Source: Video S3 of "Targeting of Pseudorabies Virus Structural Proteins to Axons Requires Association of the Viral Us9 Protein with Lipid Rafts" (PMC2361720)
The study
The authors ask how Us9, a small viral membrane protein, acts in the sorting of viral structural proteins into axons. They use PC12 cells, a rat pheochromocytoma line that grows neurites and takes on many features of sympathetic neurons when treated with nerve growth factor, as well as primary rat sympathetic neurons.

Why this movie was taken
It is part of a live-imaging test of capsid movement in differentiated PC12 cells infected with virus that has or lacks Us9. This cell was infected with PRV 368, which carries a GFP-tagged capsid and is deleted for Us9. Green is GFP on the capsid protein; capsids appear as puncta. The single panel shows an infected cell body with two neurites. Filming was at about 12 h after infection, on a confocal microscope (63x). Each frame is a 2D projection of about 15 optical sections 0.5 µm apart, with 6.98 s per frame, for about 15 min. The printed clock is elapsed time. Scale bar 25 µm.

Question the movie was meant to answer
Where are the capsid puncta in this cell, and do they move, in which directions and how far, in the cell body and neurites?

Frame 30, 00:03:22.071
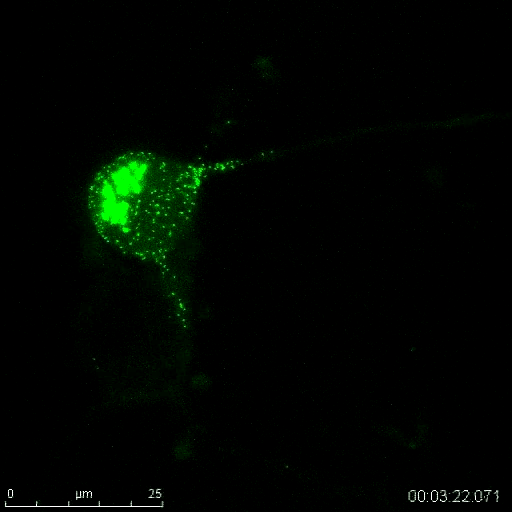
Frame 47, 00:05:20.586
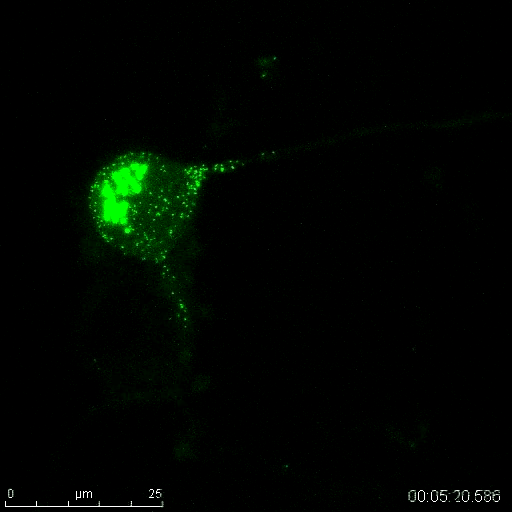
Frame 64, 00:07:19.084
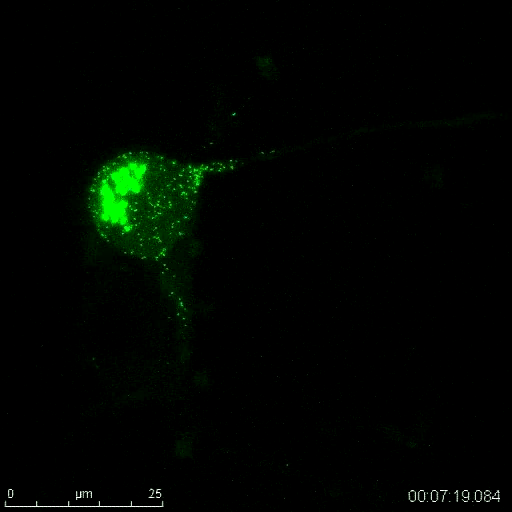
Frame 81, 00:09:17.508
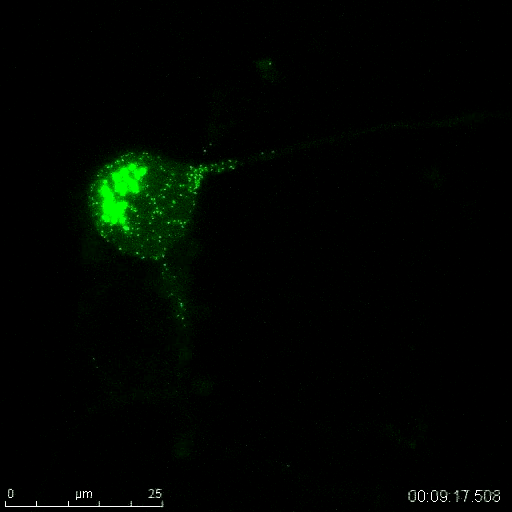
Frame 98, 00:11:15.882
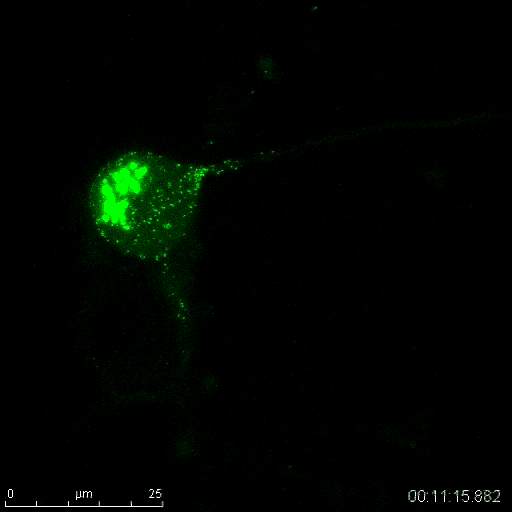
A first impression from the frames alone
All travelling capsids leave through one small gateway, next to the densest non-nuclear capsid crowd. Seen: every one of the six travellers first appears at the same short stretch of soma edge, at irregular intervals of roughly one to two minutes, although puncta line much of the periphery. The neurite base beside it holds a dense crowd that does not advance into the shaft. Inference: egress may be focused at a cell-cell contact, or the crowd at the neurite base may be virus directed to a release site rather than merely failing to enter the axon. A trivial alternative is that only this contact has an acceptor neurite able to reveal transfer.

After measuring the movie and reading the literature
Virus leaves this cell at one spot
In one infected nerve-like cell, six of six virus particles seen leaving in 15 minutes emerged within about a micrometre or so of the same spot and followed one thin track toward a neighbouring cell, which the paper's authors already reported and read as directed release.

The first reader saw that every capsid leaving this Us9-null infected cell emerges at one short stretch of its edge. That holds for 6 of 6 travellers in this one cell. A kymograph along the thin third process shows six outward tracks. Their first positions lie within 0.8 to 1.5 um of one another, depending on where the less clear sixth is taken to start, at irregular intervals of roughly 63 to 154 s. A search around the cell found no other exit: between 60 and 270 degrees no punctum appeared outside the edge in any frame, although bright planted spots passed the same filter 200 of 200 times. Puncta in the cell's own two neurites stay nearly still.

What the movie cannot test should be said plainly. Nothing marks release, fusion or membranes, and no transmitted-light image of this cell shows whose process the track is. So focused release cannot be separated from release revealed only where an acceptor process exists. If every edge punctum had equal chances, five more exits at the first site would have probability about 1.4e-5, but that assumes acceptors all around. The lower neighbour, in broad contact, shows no transfer, a weak hint that contact alone is not enough.

The neighbouring crowd is real, the densest two-dimensional patch being 2.0 um from the exit. Yet the exit's edge density ranks only 28th of 104 positions. The crowd is almost immobile, does not clearly shrink, and none of six travellers could be traced from it. The idea that it is virus queued for release is not supported.

The best explanation is transfer into a process of the uninfected cell above, then retrograde transport. Video S4, of the same cell, follows capsids along the route into that cell, where others gather near the nucleus. Against generality, S4 shows no clear new departure, and neither of the two other cells, S1 and S2, shows such transfer.

The paper already makes the point. Fig. 1E marks this track with red arrowheads; the text reports transfer to the upper cell, no other visible egress, no random egress, and suggests directed egress; Fig. 9 draws release at contacts. Later work showed preferential exit sites for HSV-1 and peripheral clustering for PRV in non-neuronal cells, without need of gE, gI and US9. New here are only numbers: six events, their spread and timing, and an immobile crowd next door.

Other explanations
(1) Only this contact has an acceptor able to carry capsids, so release elsewhere is unseen. For: capsid GFP does not mark exocytosis, and edge puncta could already be outside. Against: given the first exit, the other five landing in a site with 10.7% of edge puncta has probability about 1.4e-5 (the earlier 1.5e-6 wrongly counted the event that defined the site). This assumes acceptors everywhere, so it does not refute this rival. The lower neighbour abuts the soma and shows only a few near-static puncta and no transfer, weak evidence that contact alone is not enough. About 50%, as a reading of why one site.
(2) The neurite-base crowd feeds the exit. For: 2.0 um away. Against: nearly immobile, no clear depletion, 0 of 6 travellers traced from it. About 10%.
(3) The third process belongs to the infected cell, making this anterograde transport without Us9. Against: no directed run in its two evident neurites; in S4 the track leads to the upper cell. Not excluded without DIC. About 10%.
(4) Drift or projection artefact: excluded by six independent long tracks and small drift.

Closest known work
Nearest: PMC2361720 (source, opened): same cell, observation and directed-egress reading; only the numbers are left as new.
PMC10883806 (opened, passages): HSV-1 particles exit singly at preferential sites, including cell contacts, and PRV clusters at the periphery too; gE/gI/US9 not needed in non-neuronal cells. Same idea with a pH-sensitive label; differs in cell type and timescale.
PMC4256261 (opened, passages): single-virion PRV exocytosis in PK15 cells; no neuronal contact.
PMC11023632 (opened, passages): PRV exit from neuron cell bodies by the Rab6 route; cannot separate synaptic from non-synaptic contacts.
PMC7794026 (opened, passages): Us9 dependence of axonal sorting varies with neuronal maturation; bears on rival 3.

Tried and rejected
Fixed-threshold detection failed in S4 (63,520 mostly noise hits); replaced by filtered projection and kymograph. Tracing travellers back into the crowd: not resolvable at 7 s per frame in projection. Crowd depletion: none clear. Other exits: none in the ring search or linking; the ring search drops spots recurring at one place, so neurites rest on the kymographs. The S4 lack of new departures is weak, because the first stretch beyond the soma is poorly visible there. Corrected after checking: spread 0.8-1.5 um, crowd distance 2.0 um, chance figure 1.4e-5.

